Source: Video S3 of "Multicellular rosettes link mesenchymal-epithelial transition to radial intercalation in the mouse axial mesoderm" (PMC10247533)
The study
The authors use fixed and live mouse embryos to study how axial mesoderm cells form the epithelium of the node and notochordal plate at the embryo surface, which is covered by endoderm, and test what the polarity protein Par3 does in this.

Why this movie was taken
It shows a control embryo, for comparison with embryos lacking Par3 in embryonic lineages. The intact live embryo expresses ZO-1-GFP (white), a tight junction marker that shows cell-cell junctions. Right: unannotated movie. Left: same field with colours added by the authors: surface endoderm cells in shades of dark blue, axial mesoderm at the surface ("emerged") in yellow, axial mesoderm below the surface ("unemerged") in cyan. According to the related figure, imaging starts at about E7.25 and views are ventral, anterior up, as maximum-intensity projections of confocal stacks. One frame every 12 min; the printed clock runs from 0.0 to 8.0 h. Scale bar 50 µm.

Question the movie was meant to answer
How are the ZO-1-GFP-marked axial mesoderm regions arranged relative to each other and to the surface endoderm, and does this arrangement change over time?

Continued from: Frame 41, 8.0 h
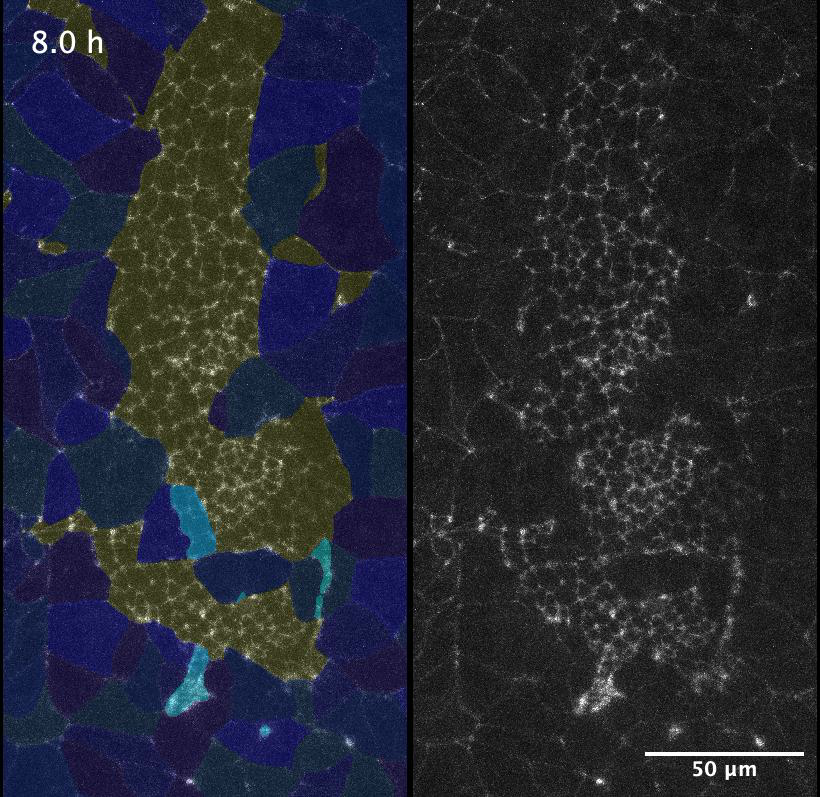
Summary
Axial mesoderm cells build the node and notochordal plate from separate polarized groups that open their apices, surface between endoderm cells and join. At 0.0 h, a large anterior sheet, two islands and several compact, ZO-1-dense posterior foci, one already partly exposed, were separated by endoderm. Emerged area then grew more than threefold, from about 2,400 to 8,300 µm², as more cells were exposed and crowded outlines loosened into rings, first in the anterior sheet and islands, later farther posterior. The partly exposed far-posterior focus formed a ring by 2.0 h, touched the posterior island by 4.0 h and was continuous with it from about 4.6 h. A small buried group opened its mesh, then surfaced near 5.8 h, bridging the anterior sheet and central island; by 8.0 h this bridge was about 14 µm wide. Endoderm cells still separated the posterior groups from the central region, with buried strands alongside. ZO-1 signal over emerged tissue fell by about two thirds, against one third at endoderm junctions, so bleaching probably explains only part of the loss. Endoderm was displaced, in places together with its own divisions.

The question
Axial mesoderm begins as discontinuous patches, some emerged and some buried, separated by endoderm (0.0 h). The arrangement changes: patches enlarge and approach (3.0 h), the anterior gap is bridged (6.0 h), and by 8.0 h most emerged tissue lies in two large regions. The anterior region contains the original sheet and central island; the posterior one combines the posterior island and far-posterior group. Endoderm still lies between them, so fusion is incomplete. Exposure is not strictly one-way, since part of the central flank is annotated as buried again after 6.6 h. The movie answers clearly for arrangement and its change, but only partly for depth, since projections flatten it and emergence relies on the authors' annotation. Arrangement also varies with stage and embryo: other control movies of the study show a younger embryo with only small foci at first, and one whose axial mesoderm forms a single main cluster joined by small satellites.

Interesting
1. Buried groups open their junctional rings and link before exposure (central cluster, 1.4–6.0 h; far-posterior flank, 4.0–5.6 h). Endoderm withdrawal, rather than polarization, may limit emergence. Moderately sure; depth is uncertain. Test with three-dimensional imaging of labelled endoderm and axial apices, and by ablating overlying endoderm.

2. Endoderm cells contract and reappear as two at the edge of axial mesoderm (3.0 h and 7.4 h), and the cell covering the future bridge does the same as the bridge surfaces (5.6–5.8 h). Endoderm division may create openings. Fairly sure of the first two divisions, less of the third; the causal link is a guess. One small cell beside the bridge then shrinks to a sliver by 8.0 h, fate unknown. Test with nuclear and membrane labels in endoderm, by blocking its division, and with a death reporter.

3. The anterior sheet widens until about 2.0 h, then loses its lateral arms and gains a smoother, narrower front. Convergence or tension along the boundary with endoderm could do this. Sure of the shape change, unsure of the cause; drift, curvature and the front leaving the field after about 5 h may contribute. Test by tracking cell neighbours, imaging myosin and laser-cutting the boundary.

